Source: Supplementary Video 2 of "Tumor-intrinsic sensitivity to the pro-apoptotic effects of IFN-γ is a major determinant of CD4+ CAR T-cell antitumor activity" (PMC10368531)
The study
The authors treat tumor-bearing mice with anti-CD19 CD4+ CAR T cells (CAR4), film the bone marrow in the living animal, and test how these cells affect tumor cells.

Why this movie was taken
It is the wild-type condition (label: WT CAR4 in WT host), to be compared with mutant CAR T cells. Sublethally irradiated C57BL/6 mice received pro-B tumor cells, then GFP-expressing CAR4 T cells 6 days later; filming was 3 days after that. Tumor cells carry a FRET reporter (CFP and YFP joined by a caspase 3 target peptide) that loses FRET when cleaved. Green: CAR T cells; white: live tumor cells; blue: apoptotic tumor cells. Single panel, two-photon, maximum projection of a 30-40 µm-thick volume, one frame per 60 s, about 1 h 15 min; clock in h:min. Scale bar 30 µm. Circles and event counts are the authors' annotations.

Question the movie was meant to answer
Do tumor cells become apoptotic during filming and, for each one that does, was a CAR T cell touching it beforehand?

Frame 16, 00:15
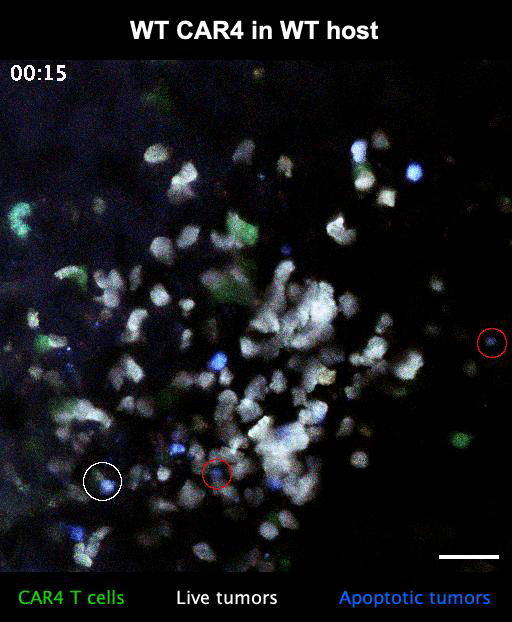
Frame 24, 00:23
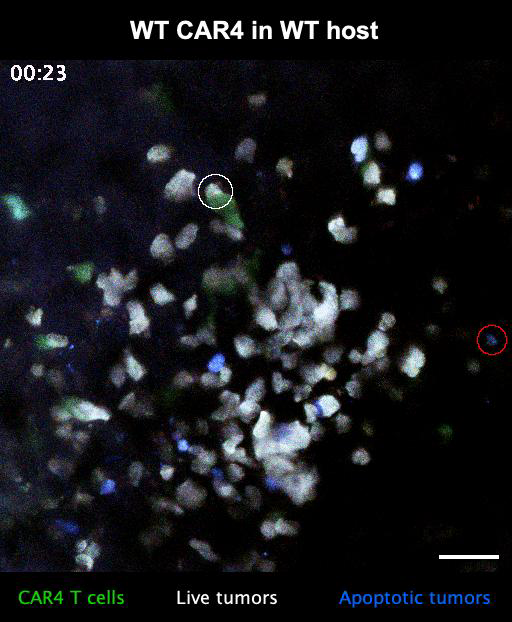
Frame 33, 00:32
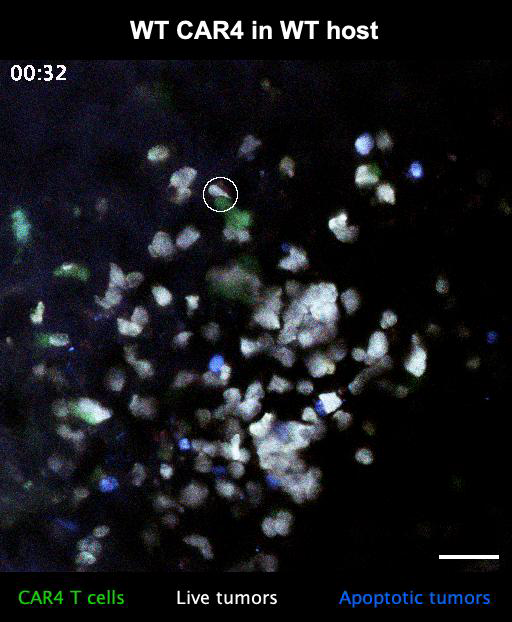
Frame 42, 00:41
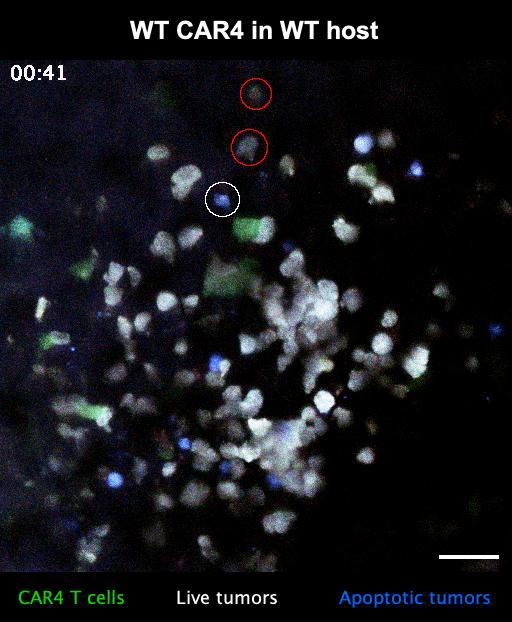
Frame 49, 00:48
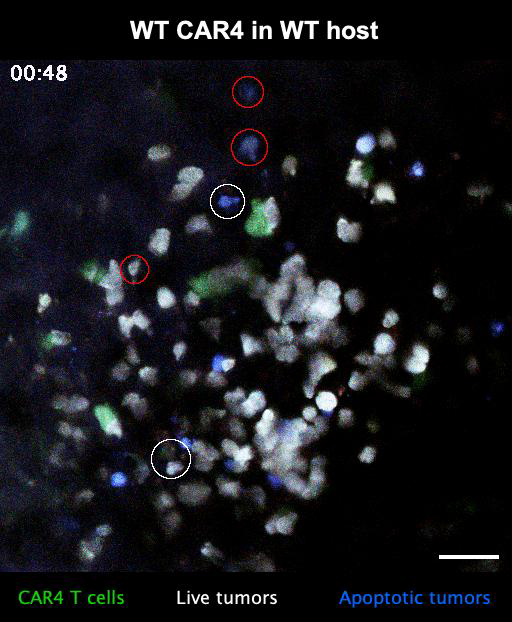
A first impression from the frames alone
The T cell lets go of the target that dies but stays on the one that lives. Frames: a dim part of the T cell stays on the first target until about 00:36, then withdraws as that target loses FRET. The second target, touched from about 00:23-00:25, keeps FRET and is still held at 01:14. Established knowledge: in cultured killer lymphocytes, caspase activity in the target promotes detachment, and failed killing prolongs the synapse. Inference: the long second contact may be a stalled kill rather than strong engagement, so long contacts in vivo could mark resistant targets or an exhausted lytic supply. This is one pair.

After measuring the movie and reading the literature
T cell drops dying target, keeps living one
In one film a single engineered T cell finally let go of a tumor cell within about two minutes of that cell's death signal while staying on a neighbor that lived, but this is one case, and the paper's own chart and other films show T cells also leaving earlier or staying on after the target dies.

The test this idea needs, contact times of dying against surviving targets over many cells, was not run, and release at death was found in only 1 of 3 readable kills. What follows is one case.

A CD4 CAR T cell at the upper edge of the tumor holds two tumor cells, partly together. The first dies and is left; the second lives and is kept. The first target's caspase reporter is flat until frame 36 and begins to change at frame 37 (00:36). Its gap to the T cell goes from 2.8 to 6.7 px in that frame and to 11.7 px in the next. A gap of about 5 px had also opened and closed at frames 31-32, so release is secure only from frame 38. The second target shows no reporter change from frame 24 to 75 and is touched, with brief small gaps, from frame 31. Drift is below 1 px, and only frames 75-80 are copies.

The reader's account needs amending. The contacts overlap at 00:30-00:35. Continuous contact with the second target is secure only from about 00:30, although pale cells sit beside the T cell from the first frame. The T cell's main body retracts at 00:29-00:32, about five minutes before reporter change, and the target moves with it on a thin dim extension. Only this last link ends as the target turns blue.

A rule of release at death is not supported. By my hand count of Extended Data Fig. 3a, 14 of 21 kills keep contact to reporter change, 7 lose it 3-11 min before, and 11 show at least one release from a still-living target. In Supplementary Video 1 the bright T cell leaves at about 00:38, before reporter change near 00:47, though a faint green haze lies near the target in between. In Supplementary Video 3 a T cell still touches a target already blue. Long contacts with survivors recur in Video 1, about 54 min, and probably in a second pair here.

Whether the long second contact is a failed kill cannot be told. Filming ends first, there is no granule or calcium signal, and one charted target died after about 41 min of contact plus 10 min. In liver, apoptosis needed 98.9 min of accumulated contact on average. Survival after contact is common for cytotoxic T cells, and CD4 CAR T cells hold targets longer than CD8 cells.

What remains is a single example of a known kind, in a paper that already charts contact for dying targets but not for survivors.

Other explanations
1. Apoptosis in the target causes release (background knowledge from cultured killer lymphocytes; primary papers could not be opened): about 35% as a contributor in this pair. For: near-coincidence, target brightens and shrinks from frame 25. Against: body retraction precedes FRET loss; caspase activity may precede visible FRET loss, so order is unresolved.
2. Pull toward the second target breaks the tether, near death by chance: about 30%. For: neck, tether and 26 px co-movement without drift. Against: none decisive.
3. The second contact is a stalled or failed kill (reader's inference): about 15%. For: about 45 min of contact without FRET loss. Against: cut off at 01:14; a charted dying target had about 41 min of contact plus 10 min delay; no granule or calcium signal.
4. The second contact is non-lytic or cytokine-type engagement: about 30%; untestable here.
5. Artefact: projection overlap, or the dim bud being a second T cell: about 15% for the bud. Drift and copied frames are excluded; general bleaching would not make only target 1 change.
These overlap and need not sum to 1.

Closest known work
Nearest: PMC10368531 itself (opened, passages and two figures): same cells, contact versus FRET loss for 21 dying targets; lacks survivors. What is left as new is only one T cell seen with both outcomes at once.
PMC11721525 (opened, passages): CAR T cells in nanowells, contact time, time to death and detachment scored; CD4 CAR T cells have longer contacts than CD8; one CD28-type CAR T cell can engage two lytic synapses at once. Differs: in vitro, human CAR.
PMC8410835 (opened, passages): most CTL contacts are followed by target survival (60-70% MEC-1/OVA or BLM, >90% B16F10/OVA or MV3). Differs: CD8 CTL, sublethal hits adding up.
PMC7681101 (opened, passages): intravital caspase-3 FRET; mean accumulated contact to apoptosis 98.9 min, so 45 min without FRET loss is not failure. Differs: liver, CD8.
PMC4288473 (search opening only): serial killing by single CD19 CAR T cells.
Could not be opened: PMC11138163 (apoptotic contraction and target release) and PMC6504219 (in vivo CAR T heterogeneity), both cited in PMC11721525; PMC4354371 (id from memory, unverified). Leads only.

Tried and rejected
Field drift as cause of the target's movement: rejected, under 1 px over frames 30-37. Frame copies: only 75-80. Insensitive reporter index on target 2: rejected, the same index rises on target 1. Second T cell in the dim bud: not resolved; the green map narrows to a neck between two lobes at frames 31-32, which favors one stretched cell. Other two circled direct kills in this movie: T cell too dim to score release. Suppl. Videos 4 and 5: too crowded at the magnification viewed. Second long-lived pair: the index stays 0.07-0.14 over frames 1-74, but its gap opens to 4-7 px at frames 33, 38-40, 65-66, 69 and 71 as the green dims, so unbroken contact is not proven. Not run: a systematic comparison of contact times for dying and surviving targets; an automatic track of target 1 was not completed, so positions are hand-seeded.

